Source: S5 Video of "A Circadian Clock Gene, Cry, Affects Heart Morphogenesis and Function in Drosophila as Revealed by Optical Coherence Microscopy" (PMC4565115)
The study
The authors use optical coherence microscopy (OCM), a label-free, non-invasive method, to image the heart of the same living Drosophila at larval, pupal and adult stages. They measure its structure and function, and test what the circadian clock gene dCry does by RNAi knock-down in heart and mesoderm.

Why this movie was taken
It is one of a series of seven, one per developmental stage, from larva to adult. This one is a pupa on day 3, about 64 h after pupa formation, imaged at abdominal segment A1. The genotype is not stated; it is probably the control (24B-GAL4/+). Top: a transverse OCM section through the heart region; there is no dye or fluorescent marker, and grey level reflects backscattered light. Bottom: chamber area (µm²) against time (s), drawn as the movie plays; the red star marks the current time point. Area was measured by software that segments the heart tube. The time axis covers about 6.2 s; acquisition was at 128 frames per second, so the 399 frames are probably every second one. No scale bar.

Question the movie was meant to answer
What, if anything, does the heart chamber do over these few seconds at this stage, and how does its area behave over time?

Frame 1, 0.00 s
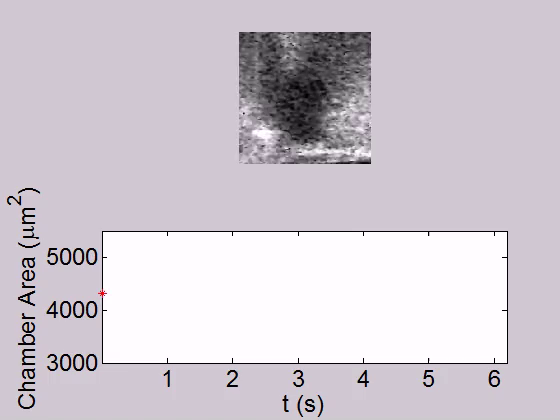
This is the dorsal vessel of a living pupa, cut across at abdominal segment A1. It is a muscular tube, its wall a single layer of paired cardiomyocytes, that pumps hemolymph through an open circulation. In a beating fly heart, the cardiomyocytes generate their own rhythm: depolarization brings in calcium, sarcomeres shorten and the lumen narrows; relaxation, helped by elastic recoil and attached alary muscles, lets hemolymph refill it through the ostia.

Metamorphosis disrupts this routine. Other work shows that an ecdysone peak starts the remodelling at about 30 h [PMC5044875], that larval aortic cardiomyocytes are reprogrammed to contract [PMC10822924], and that a conical chamber forms in A1 and A2 [PMC3143160]. Heartbeat slows and can stop for a time during this rebuilding. The recording therefore asks whether the wall at about 64 h contracts, how regularly, and how much area each beat displaces.

At this instant the chamber is open, at roughly 4,300 µm², equivalent to a circle about 74 µm across. Its hemolymph scatters little light, so the lumen is dark against brighter tissue, probably including fat body; the thin wall is not distinctly resolved. The lumen tapers toward a bright layer that is probably the dorsal body wall, because the signal fades away from it. One frame cannot tell whether this is diastole, mid-contraction or a resting, arrested heart.

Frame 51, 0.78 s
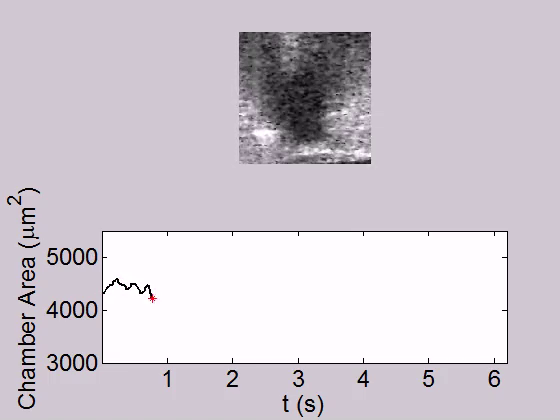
The heart chamber stays open through this interval, with no clear contraction. Had the cardiomyocytes shortened together, the lumen would have narrowed sharply and refilled; instead the dark hemolymph space keeps nearly the same outline. Its measured area wanders between about 4,200 and 4,600 µm², a spread of under 10%.

The area has small crests near 0.2, 0.5 and 0.7 s. That spacing would suit weak beats at about 4 per second, but the tissue on the lumen's two flanks shows no matching movement. The same study's heart a day earlier, when most beating has stopped, gives area ripples of a similar relative size. Most of these ripples are therefore probably small errors in tracing a thin wall against speckle.

The opening frame therefore looks more like a relaxed or arrested chamber than mid-contraction. Cardiomyocytes may be electrically quiet during remodelling, or excited but too weakly coupled to contraction to close the tube; this recording cannot separate these. A pause between beats also remains possible, and the latest dip, to about 4,200 µm², is too small to call systole.

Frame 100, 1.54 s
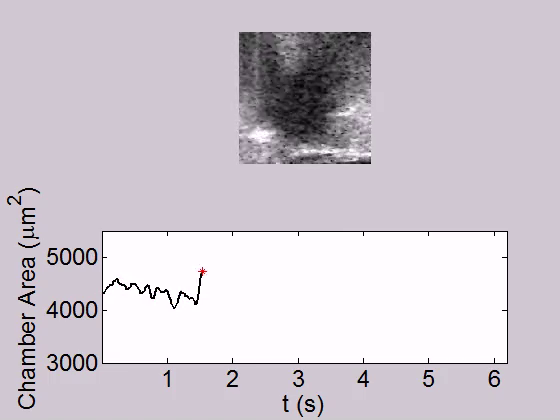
The chamber abruptly widens at the end of this interval, the first sizeable movement of the recording. Before that it shrinks slightly: around 1.0–1.2 s the lumen's narrow end, beside the probable body wall, partly fills in and stays so, while area drifts down, touching about 4,050 µm² near 1.1 s. This looks like a slow change in tone or filling and not a beat. The irregular ripples weaken the idea of a 4-per-second rhythm.

From about 1.43 s area climbs from roughly 4,100 to 4,700 µm² in about 0.1 s, a gain near 15%. Both flanks of the lumen move apart and the bright tissue beside it shifts outward, so this is real movement and not a tracing error alone.

No strong narrowing came first, so this is not plainly refilling after a beat. The cardiomyocytes may have been holding slight tone and then let go, with elastic recoil and alary attachments opening the tube. Alternatively, hemolymph pushed in from another segment, or body-wall movement, could have stretched a passive wall. A fully arrested, motionless chamber now looks less likely, though its own contraction remains unproven.

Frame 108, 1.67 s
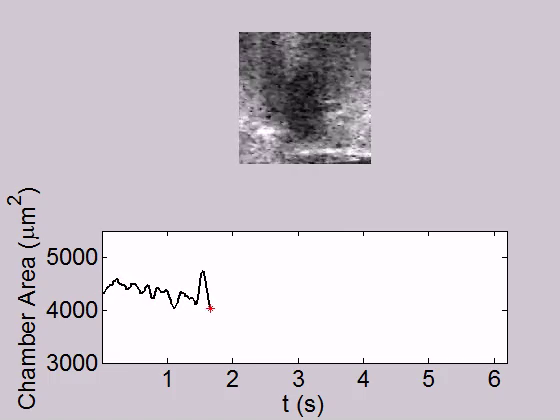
The chamber now narrows as fast as it widened. After holding near 4,740 µm² for a few hundredths of a second, its area falls steadily to about 4,030 µm² by 1.67 s, a loss of roughly 15% in about 0.1 s. Both flanks return inward by similar amounts. The lumen's narrow end fills with tissue slightly later, most strongly near 1.62 s, while the bright layer beside it hardly moves. That favours local wall movement over a shift of the whole body.

This is the best candidate so far for active shortening of the cardiomyocytes. Widening followed at once by narrowing would fit a contraction wave: hemolymph pushed from a neighbouring segment stretches A1, then A1's own muscle contracts. The late closing of the narrow end fits that order. But the flanks have only returned to their resting width and the area to its earlier low, so elastic recoil of a passively stretched wall remains an equally good explanation. Narrowing well below that level would favour true systole and weaken the idea of a simple release of tone.

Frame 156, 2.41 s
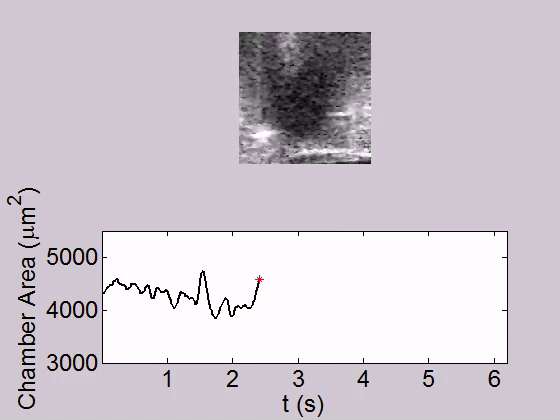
The chamber settles after its narrowing, then abruptly widens a second time. Its area trace bottoms near 3,850 µm² at about 1.74 s, rebounds to about 4,220, dips again to about 3,900 near 2 s, then holds close to 4,080 µm² for about 0.25 s. The tissue does not follow those swings: by about 1.7 s both flanks are at their resting width and the narrow end has reopened, and neither then moves consistently. The rebound and second dip are therefore probably tracing error, or a movement too small to see, and do not establish a weak twitch.

From about 2.3 s the area climbs to nearly 4,600 µm², and the lumen again broadens on both flanks while the layer at its narrow end stays put. This repeats the first widening about 0.85 s later, again from rest and without a strong narrowing just before it. Recurrence makes a single chance disturbance less likely and slow, intermittent heart activity more plausible, but two events do not establish a rhythm, and passive filling remains possible.

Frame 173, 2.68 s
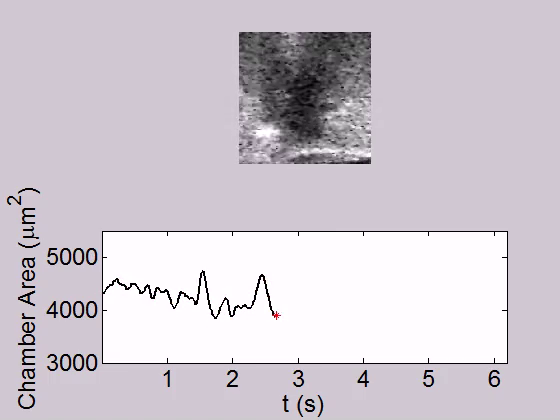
The chamber completes a second widen-and-narrow cycle, and it closely resembles the first. Its area crests near 4,670 µm² at about 2.45 s, falls to roughly 3,930 by 2.63 s, then slows almost to a halt near 3,900. That is a loss of about 16% in 0.2 s, with the crest about 0.9 s after the previous one. Both flanks move back by similar amounts, and the narrow end fills in slightly near 2.5–2.55 s, less than in the first cycle. The neighbouring bright layer barely moves, so the wall itself is moving.

The traced floor lies about 5% below the 4,080 µm² held before this widening, but the flanks simply regain their resting width. This undershoot is within the size of the ripples and is not evidence of shortening. The cycle fits a wall stretched by arriving hemolymph that then recoils, as well as a weak contraction. Either way the lumen stays largely open and little is displaced: at most shallow, intermittent activity. A third crest near 3.35 s would support a rhythm.

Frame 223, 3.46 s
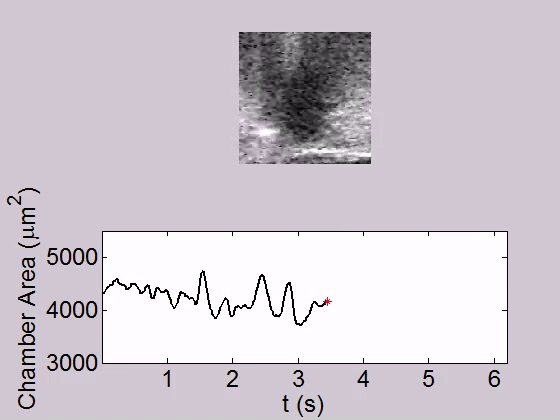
The chamber goes through a third widen-and-narrow cycle, sooner than expected. Its area crests near 4,530 µm² at about 2.87 s, only 0.4 s after the previous crest, then falls to about 3,720 by 3.05 s, the lowest traced value so far. Both flanks are back at resting width by about 2.95 s. Just then tissue is still pressed into the narrow end, and the opposite end of the lumen fills slightly, so the chamber is briefly smaller than at rest. A passively stretched wall should stop near its resting size, so this strengthens the case for active cardiomyocyte shortening, though a rebound or drainage to a neighbouring segment is still possible.

The closure is short. By about 3.0 s the outline looks as it did before the cycle, although the area trace stays low until 3.1 s and climbs back to about 4,150 by 3.25 s. That slow recovery, and the small hump it ends in, have no clear counterpart in the tissue.

No large widening came near 3.35 s, so the 0.9 s rhythm fails. The three visible events are 0.9 and 0.4 s apart, probably an irregular pacemaker or irregular pulses of hemolymph.

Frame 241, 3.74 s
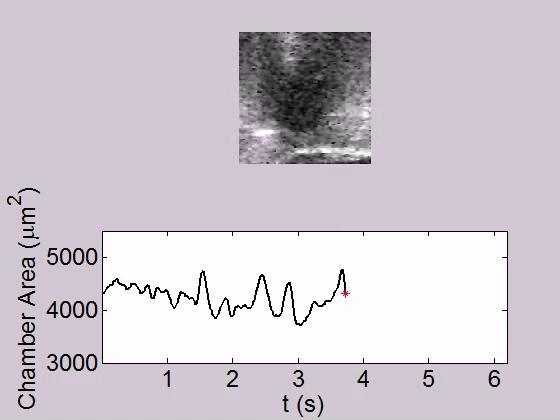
The chamber widens and begins to narrow again, its fourth large cycle. Its area trace holds near 4,170 µm² until about 3.5 s, then rises at an accelerating rate to about 4,770 by 3.68 s, the largest value so far. The tissue shows less of a ramp: both flanks stay at resting width until about 3.6 s, then move apart in less than 0.1 s. By 3.74 s area is back to about 4,320, the flanks are returning and tissue is filling the narrow end, while the bright layer beside it stays nearly still.

The flanks open and close at similar speeds, so speed alone does not distinguish cardiomyocytes firing and shortening from a wall that is stretched and recoils. The order is more telling: the narrow end closes as the flanks come in, as in the earlier cycles. Stretched cardiomyocytes shortening would produce this, but so could hemolymph entering and leaving.

This crest comes about 0.8 s after the last large one. The interval since then showed no smaller beat in the tissue, so there is no sign of a faster pacemaker with weak beats between the large ones.

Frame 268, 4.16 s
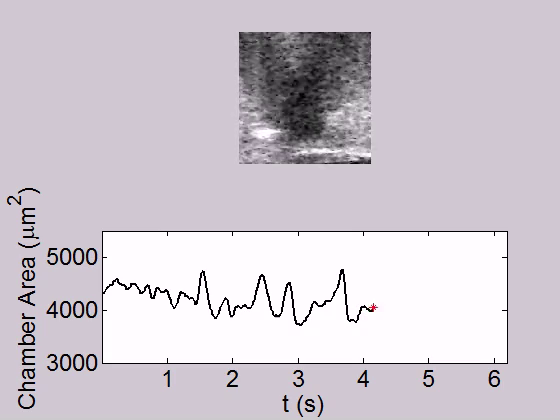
The chamber finishes its fourth narrowing, closes briefly beyond its resting size, then reopens. Its area falls from the 4,770 µm² crest to about 3,800 by 3.80 s, a loss near 20% in about 0.12 s and the largest yet. Between about 3.75 and 3.80 s tissue fills both ends of the lumen, most clearly the narrow one, as the flanks reach and slightly pass their resting width.

A passively stretched wall should stop near its resting size, so this brief extra closure favours active shortening of the cardiomyocytes; a mechanical rebound or low pressure after hemolymph drained away could also draw the wall in. The shortening is not clearly sustained: the area trace stays near 3,800 for another 0.1 s, but both ends have already reopened by about 3.84 s.

Area recovers to about 4,080 µm² by 4.0 s, close to its usual resting level, and the outline then stays steady. No large crest has followed 0.4 s later, and the shallow shoulder in the trace has no matching wall movement, so it does not count as a beat.

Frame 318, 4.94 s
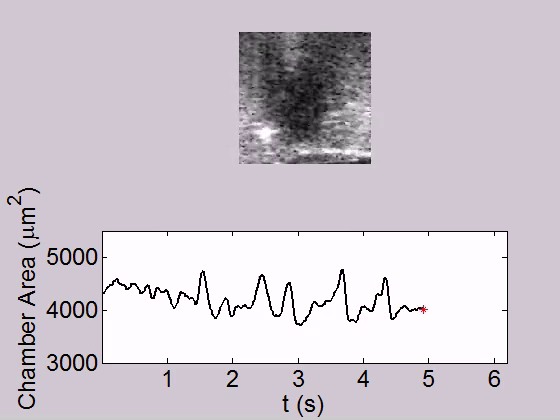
The chamber runs through a fifth large widen-and-narrow cycle, then goes quiet. The area trace rises from about 4,000 µm² to a brief shoulder near 4,300, then to a crest near 4,620 at about 4.34 s. Only the second step is plain in the tissue: the flanks stay near resting width until almost 4.3 s and then move apart, so there is no firm sign of hemolymph arriving in two pulses. Area drops to about 3,840 by 4.45 s, a 17% loss in about 0.1 s. As the flanks come back, tissue presses into the narrow end, most strongly near 4.41 s, and the opposite end fills slightly, while the bright layer stays nearly still.

As in the two cycles before, both ends are briefly closed when the flanks are already at rest, which favours weak active shortening over recoil alone. The lumen reopens by about 4.5 s and stays still, with area settling near 4,020.

The large crests are now 0.9, 0.4, 0.8 and 0.66 s apart. With nothing visible between them, irregular, shallow activity with pauses fits better than a steady pacemaker.

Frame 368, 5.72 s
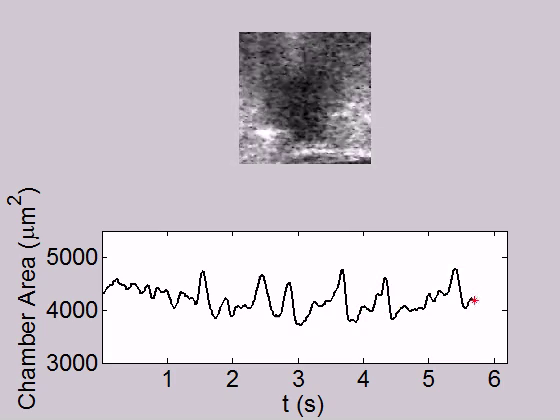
After a pause, the chamber runs a sixth large widen-and-narrow cycle. During the pause it slowly enlarges: the narrow end clears and one flank eases outward a little, while area rises from about 4,020 µm² to roughly 4,310–4,360. This suggests gradual filling or loss of tone. The small steps in the trace near 5.0 and 5.17 s have no separate wall movement, so they are not firm evidence of hemolymph pulses.

From about 5.34 s both flanks move quickly apart and area reaches about 4,780 near 5.42 s, matching the fourth crest. The flanks then return and the narrow end fills, most near 5.47 s but less than in the three cycles before, as area falls about 15% to 4,040 by 5.56 s.

Narrowing stops close to the level held before the pause ended, and the extra closure is weaker, so elastic recoil could explain this cycle more easily than the third to fifth. Area has since recovered slightly, to about 4,180. The gap of almost 1.1 s, the longest between large crests, strengthens the reading of irregular, shallow activity with pauses.

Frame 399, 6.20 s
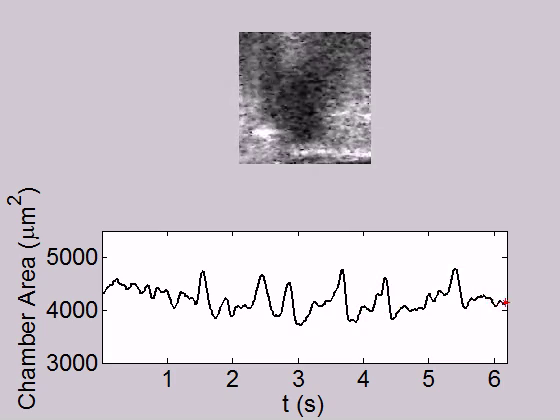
The chamber rests through the end of the recording, with no seventh large cycle. Its area drifts up to about 4,280 µm² near 5.85 s, eases to about 4,080 by 6.03 s and ends near 4,150, a range of about 5% that is no larger than the early ripples. The lumen stays open and its flanks hardly move, so the cardiomyocytes are probably relaxed between events. Only 0.8 s has passed since the last crest, within the range of earlier gaps, so this could be a pause or the end of a bout.

Over 6.2 s the chamber made six large cycles, 0.4 to 1.1 s apart, each losing 15–20% of its area and never closing. That is about one per second. Other work with the same imaging method gives average resting rates of 3.5 per second in larvae, 2.1 in early pupae, 2.8 in late pupae and 7 in adults [PMC7324573]. Slow, irregular, shallow activity therefore fits a heart midway through remodelling, with excitation or contractile machinery probably incomplete. Passive movement driven from a neighbouring segment is still not excluded, since every cycle began with widening.

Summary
The dorsal vessel is a tube of cardiomyocytes. In a working fly heart, their shortening narrows the lumen, while recoil and attached alary muscles reopen it to hemolymph. During metamorphosis this muscle is rebuilt, and other work shows the beat slows or stops for a time.

Here the A1 chamber stayed open for about 1.4 s, with area drifting unevenly from about 4,600 to 4,050 µm² as the lumen's narrow end, beside the probable dorsal body wall, partly filled in. It then made six large cycles, with crests near 1.54, 2.45, 2.87, 3.68, 4.34 and 5.42 s, each at 4,530–4,780 µm² and followed by a 15–20% loss. In each, both flanks moved apart and back within about 0.2–0.3 s, and tissue filled the narrow end just after the crest. In the third, fourth and fifth cycles both ends were briefly closed when the flanks were already at rest, which favours weak active shortening. Between cycles the outline returned to the same resting shape. From 5.6 s the chamber rested near 4,150 µm². Probably a half-remodelled heart was beating shallowly, although passive filling and drainage could contribute.

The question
The movie answers this partly. The chamber does move: it is neither fully arrested nor pumping strongly. Its area fluctuates mostly between 3,700 and 4,800 µm², with six large excursions separated by 0.4–1.1 s, and the lumen never closes. The area trace complete at 6.20 s shows this irregularity. The brief closures near 2.95, 3.78 and 4.41 s are the best evidence for contraction. The smaller humps and long low floors in the trace are not matched by visible wall movement and are probably tracing error.

The same study's recordings bracket this stage: a day earlier the area shows only ripples, and a day later the chamber beats 16 times in 6.2 s by narrowing from a wide resting lumen. On day 3 it instead widens from a narrower resting shape. One cross-section cannot separate local shortening from pressure arriving from a neighbouring segment, and six seconds in one pupa cannot define a rate for this stage.

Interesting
1. Each large event begins as widening from rest, unlike the narrowing beats a day later. Hemolymph from a neighbouring segment may stretch A1 first, or resting muscle tone may be released. The pattern is clear but its cause uncertain. Imaging A1 and A2 together, with a calcium reporter in the cardiomyocytes, would show whether A2 narrows or A1 calcium falls first.

2. The narrow end closes a few hundredths of a second after the flanks are widest. Stretch may trigger A1's own contraction, or the tube may simply change shape as hemolymph passes. The order recurs in all six cycles, though weakly in the second; its cause is uncertain. Silencing the A1 cardiomyocytes should abolish the closure but spare the widening if the first idea is right.

3. Large cycles follow 1.4 s of quiet, and the recording ends at rest. Activity may come in bouts, from an immature pacemaker or changing neural or hormonal input. Confidence is low. Recording for many minutes, then repeating with cardiac innervation silenced, would separate these.

